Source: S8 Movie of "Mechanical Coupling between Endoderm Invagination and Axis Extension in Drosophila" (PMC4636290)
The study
The authors ask which physical forces from neighbouring tissues act on the germband, the tissue that lengthens the body axis during gastrulation. They track cell shapes in normal and mutant embryos, and also use a simplified system, mutant embryos that fail to form cells.

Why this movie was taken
It shows the lateral surface of one living acellular mutant Drosophila embryo, in which polarized cell intercalation is not expected. The embryo expresses sqh-GFP (Myosin II regulatory light chain; white/grey), marking the actomyosin network. Top panel: Z-projected confocal stack. Bottom panel: the same embryo overlaid with arrows from Particle Image Velocimetry (PIV), which tracks movement of the Myosin II signal. In the matching figure, arrows give displacement since the previous timepoint, with colour showing magnitude (red fastest); the movie probably uses the same scheme. It covers 0 to 32 min from the start of gastrulation movements, in 64 frames (about 30 s apart). No clock or scale bar is printed. Orientation is unlabelled; probably anterior left and ventral down, as in the paper's other lateral views.

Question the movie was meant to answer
How do the distribution and movement of surface Myosin II change over time in an embryo without cells, and does this differ between regions?

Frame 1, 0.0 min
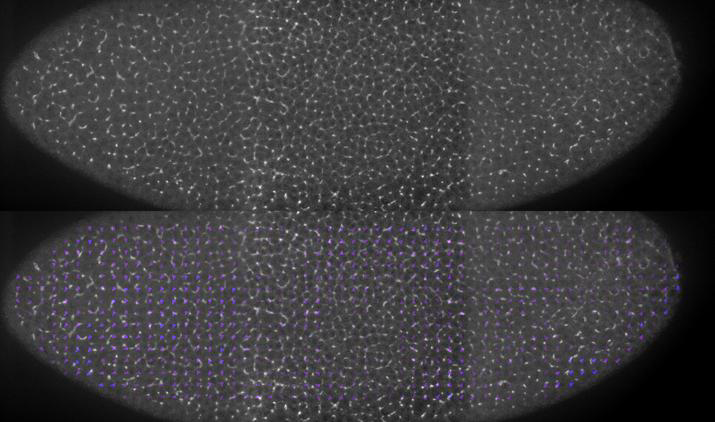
The embryo is one large shared cytoplasm, its surface lined by an actomyosin cortex. In a normal fly embryo, membrane grows down between the nuclei, with Myosin II at the furrow tips, to make an epithelial sheet. The germband then lengthens partly by intercalation, as polarized Myosin II shrinks selected cell junctions, while neighbouring regions, such as the invaginating mesoderm and posterior midgut, can pull on it. Without cells there should be no junctions to exchange, so any large-scale flow must come from contractility, tension and drag in the continuous cortex and cytoplasm. The experiment asks whether Myosin II still concentrates in particular regions, and whether the rest of the surface moves in response.

At the onset, Myosin II is spread over the whole lateral surface as dots, short bars, arcs and incomplete rings. These are probably remnants of the furrow network that failed to close around nuclei. The mesh is densest and most ring-like mid-embryo and more broken toward both ends, although stitching of image tiles makes brightness hard to compare across regions. No pole or band is clearly enriched and no long cables have formed. PIV arrows are tiny and slow, so the cortex is nearly still, with no strong directed flow yet.

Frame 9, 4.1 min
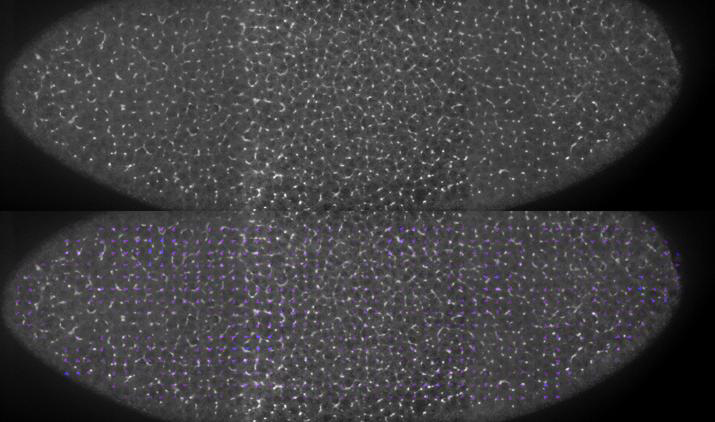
The cortex stays close to mechanical balance over these first four minutes. Myosin II is still spread across the whole lateral surface as dots, bars and open arcs, and many of them, such as the long hooked bars at mid-embryo, can be followed almost in place. The furrow remnants are therefore stable over minutes, held in a network that is neither collapsing nor being dragged away. If they are contractile, their pulls presumably still largely cancel, because no region is clearly richer in Myosin II than its surroundings.

PIV displacements remain tiny. Patches of slightly faster movement appear and fade at different places, including near the presumed posterior pole at about 2.5 to 3.6 min, but that one has weakened again by 4.1 min. This looks more like local jitter than the start of a flow. Having Myosin II across the surface is thus not enough to move it; probably a regional imbalance in tension is still missing.

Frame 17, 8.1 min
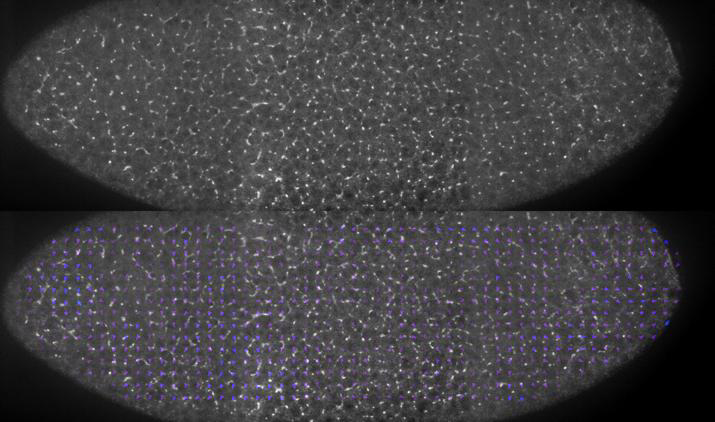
The cortex is still close to balance, but its Myosin II network is being remodelled, and the presumed posterior end is starting to look different. There, over roughly the last two to three minutes, part of the Myosin II has taken the form of fine, hazy strands between the older dots and bars. This may be new cortical actomyosin assembling, although a slight change in focus could also reveal such strands. In normal embryos the terminal patterning genes switch on Fog in the posterior midgut primordium, and its invagination depends on Fog (PMC7054018); that patterning probably does not need finished cells.

Elsewhere the furrow remnants are turning over in place: mid-embryo arcs look more broken, and the dorsal trunk has lost about a fifth of its bright pieces since the start, while some long bars persist. PIV displacements rise briefly at 6.1 min, fall by 6.6 min, and rise modestly again at 8.1 min toward both ends. Beneath this flicker the ventral half of the trunk creeps ventrally, by only about 0.3% of embryo length since 4.1 min, while the dorsal cortex stays put. A weak ventral imbalance in tension may therefore already exist, but there is no strong flow.

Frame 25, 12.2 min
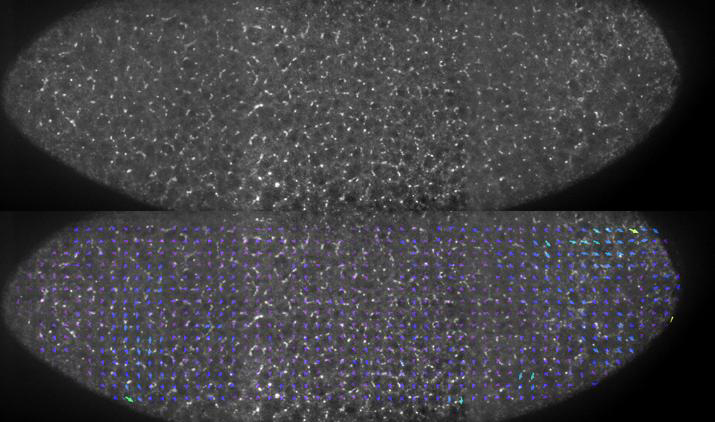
The cortex begins to leave mechanical balance in two places. The ventral half of the trunk keeps creeping ventrally, slowly but steadily, by about 0.6% of embryo length since 8.1 min, while the dorsal trunk hardly moves. The posterior end starts a little later and then becomes faster. Its Myosin II has changed from scattered dots and bars with hazy strands into a denser, finer speckle, strongest toward the presumed dorsal side of the pole, while long bars at mid-embryo stay almost in place. Movement there begins unevenly: a small dorsal-posterior patch speeds up at 10.2 min, slows by 10.7, then a larger posterior region moves faster at 11.7 and 12.2 min, with many of the fastest arrows pointing toward the pole.

Probably the posterior actomyosin is contracting and starting to pull on the continuous cortex, in the region where the midgut primordium would form. The ventral creep is strongest toward the ventral side and absent dorsally, which fits a pull from the mesoderm-fated region rather than rolling of the whole embryo. In normal embryos mesoderm and endoderm invaginate in sequence (PMC7054018), and ectoderm cells move ventrally as the mesoderm goes in (PMC11081494). No single posterior source explains the motion.

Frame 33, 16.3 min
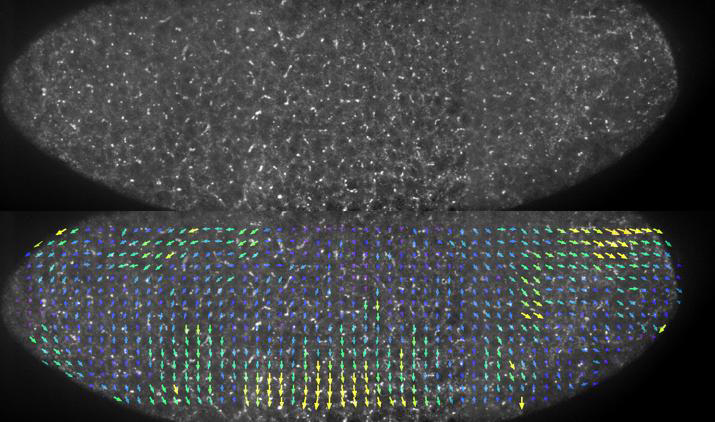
The cortex has left mechanical balance and now flows as connected sheets toward more than one destination. After a lull at 12.7 min, the dorsal-posterior surface moves toward the pole from 13.7 min and is fastest at 14.7. By 15.7 min the motion has spread anteriorly and turned obliquely ventral. Meanwhile the slow ventral creep of the trunk speeds up along its whole length, with a brief fast posterior patch at 14.2 min, and is broad and strong by 16.3 min. Over these four minutes the ventral trunk and the dorsal-posterior cortex each travel about 1.7% of embryo length, so the two flows are equally large. The dorsal-anterior surface is now also drifting anteriorly.

Fine Myosin II speckle and strands persist near the posterior pole, where much of the cortex is slower than the material approaching it. That fits a contracting posterior zone drawing in its surroundings. The ventral flow probably reflects contraction in the mesoderm-fated region, whose midline is out of view. Without intercalation, separate regional pulls could thus be transmitted through the continuous cortex. The opposing flows argue against simple embryo drift.

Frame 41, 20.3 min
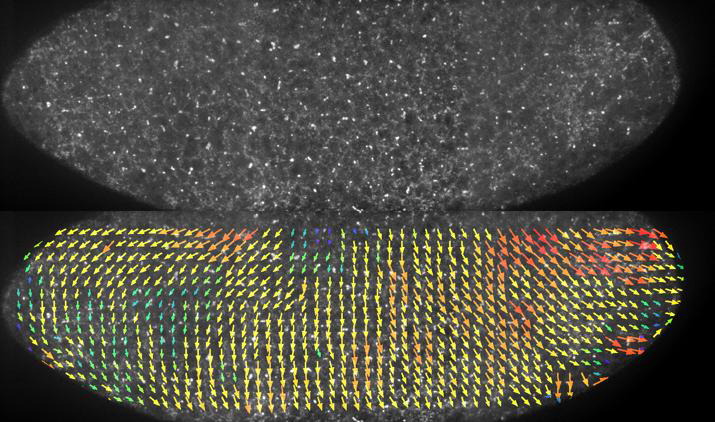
The cortex now flows as one coupled sheet under at least two pulls. Ventral flow along the trunk eases slightly by 17.8 min while flow toward the posterior pole strengthens, so the posterior briefly leads. From 18.8 min fast motion then takes in most of the trunk, reaching much of the anterior at 20.3 min. This surge moves the lateral trunk almost straight ventrally, with little posterior component, so it is probably a renewed ventral pull more than posterior pull passed forward. Over the four minutes the ventral trunk and the dorsal-posterior cortex travel equally far in their own directions, about 3% of embryo length.

Flow directions differ by region: posterior-ventral in the posterior half, ventral along the trunk and anterior-ventral toward the head, parting around a slow dorsal patch. Rolling could add to the shared ventral motion but not to this divergence. Cortex also begins to converge slowly on the anterior-ventral end.

Myosin II forms a finer, denser mesh near the posterior pole, while trunk bars have mostly given way to dots. Much of that mesh is now moving too, so the posterior convergence point probably lies at or beyond the visible pole.

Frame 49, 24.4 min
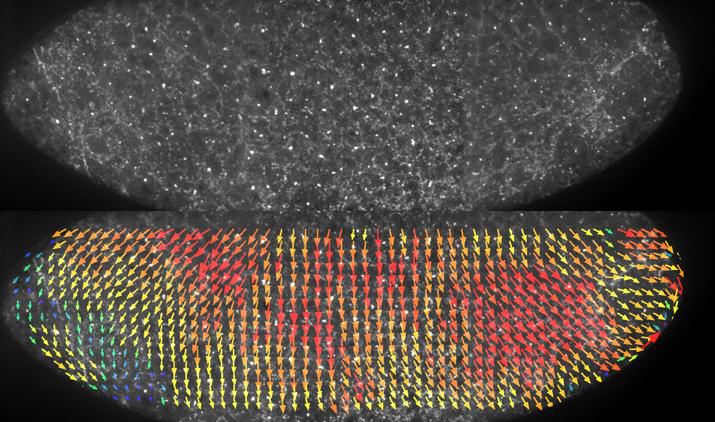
The cortex keeps flowing, but in regional surges, and Myosin II is now organising near both ends. Fast motion occupies the posterior trunk at 20.8 min and mid-trunk at 21.8. The posterior then slows at 22.3, with cortex along its ventral side curving up toward the pole. The pole speeds up at 23.9 min, and by 24.4 most of the trunk moves fast, including the formerly slow dorsal patch. Posterior pull is thus probably intermittent, and convergence from both the dorsal and ventral sides supports a sink at or beyond the pole.

The anterior-ventral end stays slow while dorsal cortex streams toward it, and its Myosin II mesh thickens. This may be a second sink, perhaps where the anterior midgut would form. By 24.4 min thin Myosin II strands lie across the incoming flow: a long one near the anterior pole and a short oblique one posteriorly, clear from 23.9. They could be cables gathered by converging cortex, or shallow folds. The trunk keeps scattered dots and mesh without comparable cables, so it is probably being pulled largely from elsewhere.

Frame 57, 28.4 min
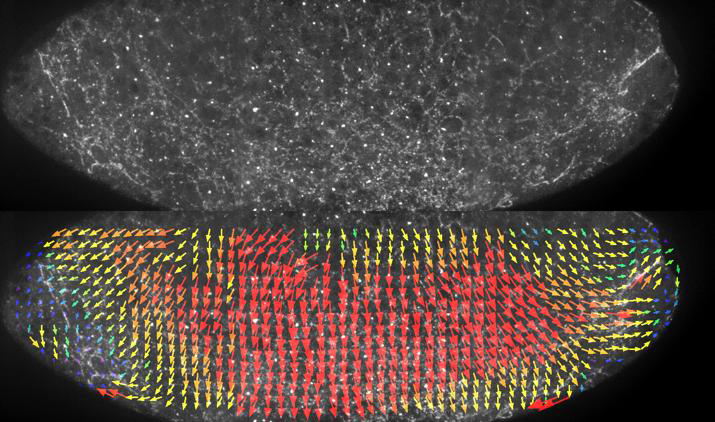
The posterior cortex is now piling up along a line instead of flowing smoothly past the pole. The short oblique Myosin II strand seen earlier brightens from about 26.4 min and sharpens by 27.9 into a long line, with a small notch in the embryo outline at its dorsal end from about 26.9. Trunk cortex streams into it, fast at 25.9 to 26.4 min, while cortex on the pole side stays mostly slow. This fits a contractile cable or, given the notch, a shallow fold where the invaginating midgut would form. The sink thus lies at least partly on the visible surface, not only at or beyond the pole. A second thin strand gathers near the posterior-ventral edge from about 27.4 min.

Posterior inflow ebbs by 27.9 min and recovers at 28.4, while the trunk keeps moving ventrally, so the two pulls are partly separable. Myosin II has thinned dorsally, where the cortex is being stretched apart, and is denser ventrally, where it converges, so flow probably carries it there. The anterior strand and anterior-ventral mesh also thicken, in cortex moving far more slowly than the trunk, which supports a second, anterior sink.

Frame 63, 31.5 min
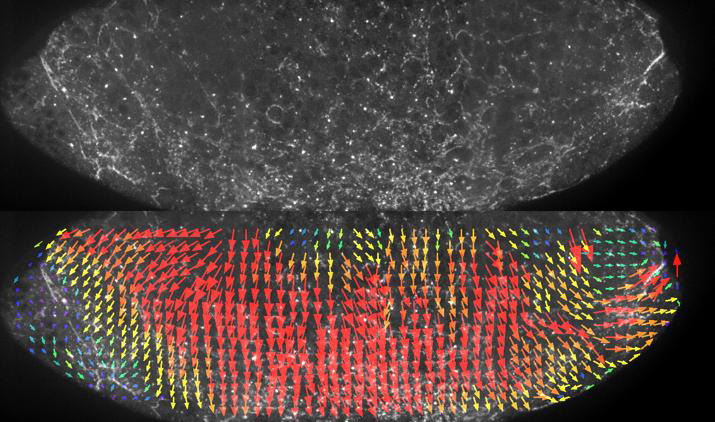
The cortex keeps converging on separate regions, and the two ends now look alike: each has a Myosin II line with flow reaching it mainly from the trunk side. The anterior strand sharpens into a long, nearly continuous line that meets the embryo outline at a slight bend. The cap beyond it has dimmed and only creeps toward the line, several times more slowly than the trunk flows. Dorsal cortex streams toward it fast at about 29 to 29.5 min, eases by 30.5 and speeds up again by 31.5. The posterior line shortens, from about 8% to 5% of embryo length, and its bright part lies closer to the pole's edge, as if it were contracting or being carried into a deepening fold; inflow there also waxes and wanes.

Ventral trunk flow stays fast throughout, at about 1.5 to 2% of embryo length per minute, so it probably has its own sustained pull, beyond the visible ventral edge. Myosin II remains dense ventrally and sparse dorsally, where flow parts around a slow patch. New structures also assemble: fainter strands lie parallel to the anterior line and along the posterior-ventral edge, and in the trunk Myosin II speckle gathers around a round dark area into a closed ring by 29.0 min that then moves ventrally with the flow. Regional contractility can therefore plausibly organise large-scale flow without cell intercalation, though forces are not measured here.

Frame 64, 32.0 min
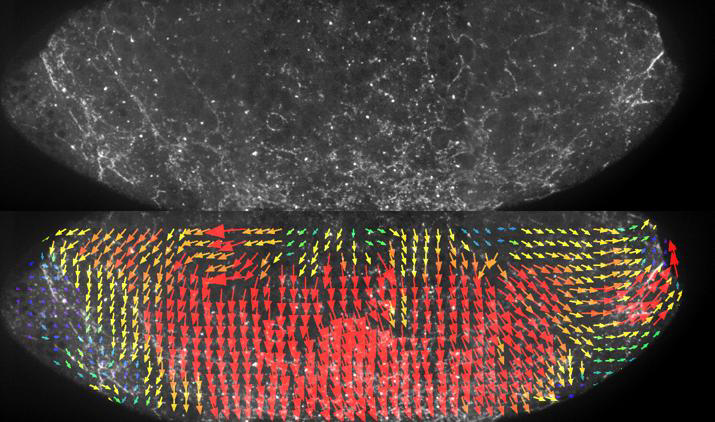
The cortex keeps the same regional flow pattern through the last half minute, with no sign of returning to balance. Ventral flow stays fast along the trunk and is strongest at mid-embryo, so the ventral pull persists. The dorsal-posterior cortex, partly slow at 31.5 min, now moves more directly toward the pole, while inflow to the anterior line slackens somewhat. Flow still parts around a slow dorsal patch, and the ventral-posterior edge has slowed locally. A few isolated long arrows dorsally and at the pole's edge are probably tracking errors.

Myosin II barely redistributes: both end lines persist, and cortex beyond the anterior one stays nearly still. A fainter strand on its trunk side, roughly parallel to it, may be cortex gathered or stretched by the inflow. Myosin II thus ends concentrated in lines at both ends and denser ventrally. This supports several regional pulls acting through a continuous cortex without cell intercalation, though contraction and passive accumulation cannot be separated here.

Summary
This acellular embryo has one continuous actomyosin cortex over a shared cytoplasm, so a regional pull can travel across the surface without cell junctions. Until about 8 min, Myosin II sits in dots, bars and arcs, probably furrow remnants, and the cortex moves little. Motion then begins in two places: the ventral trunk creeps ventrally from about 8 min or slightly before, and the posterior end starts toward the pole at about 10 to 12 min, as its Myosin II turns from hazy strands into dense speckle.

From 13.7 min the dorsal-posterior flow is clear, and by 16.3 min the ventral flow is equally large. By 20.3 min most of the surface flows, parting around a slow dorsal patch: posterior-ventrally behind it, ventrally along the trunk and anterior-ventrally ahead.

From about 24 min Myosin II forms lines near both ends, and by 28.4 min it is sparse dorsally and denser ventrally. Both lines and the flow persist at 32.0 min. Contraction at the posterior, ventral and perhaps anterior regions probably drives this, but passive accumulation contributes to the pattern too.

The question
Myosin II goes from widespread furrow remnants with little motion (0.0, 8.1 min) to a finer mesh in a surface-wide flow (20.3 min), then to lines near both ends and ventral enrichment (28.4, 32.0 min). Regions clearly differ: the trunk moves ventrally and fast, at up to about 2% of embryo length per minute, the posterior cortex converges on its line, the dorsal-anterior cortex streams toward the anterior line, and the cap beyond that line only creeps.

The movie answers the descriptive question clearly, apart from early brightness comparisons, which tile stitching limits. It answers the cause only partly. Large-scale flow occurs without cells to intercalate, and a ventral then a posterior start matches the normal sequence of mesoderm and endoderm invagination (PMC7054018). But forces are not measured, the ventral midline is out of view, and one embryo is shown.

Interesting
1. The anterior line separates flowing trunk cortex from a dim, slow cap that creeps toward the line (28.4, 32.0 min). It could be a contractile cable, a fold or a boundary between stiff and fluid cortex. The pattern is clear; its cause is uncertain. Laser cuts along and across the line would compare tension, and optical sections would reveal a fold.

2. Posterior inflow surges and ebbs (slower at 22.3 and 27.9 min, faster at 23.9 and 28.4), while late ventral flow is steadier. Posterior contraction may be pulsed, or resistance may vary. I am moderately sure of the surges, less of the cause. Faster imaging could test whether Myosin II peaks precede them. In normal embryos loss of Fog blocks posterior midgut invagination but not mesoderm invagination (PMC7054018), so blocking Fog or mesoderm fate here could separate the two pulls.

3. In the dorsal trunk, the bright remnants fall by more than a third between 0 and 12.2 min, before that cortex moves appreciably. Flow is therefore unlikely to be what breaks them there; their loss might instead soften the cortex and permit flow. The order is clear in this region, though focus may contribute; the softening is a guess. Local Rho activation or inhibition, with tracking of remnants, could test this.

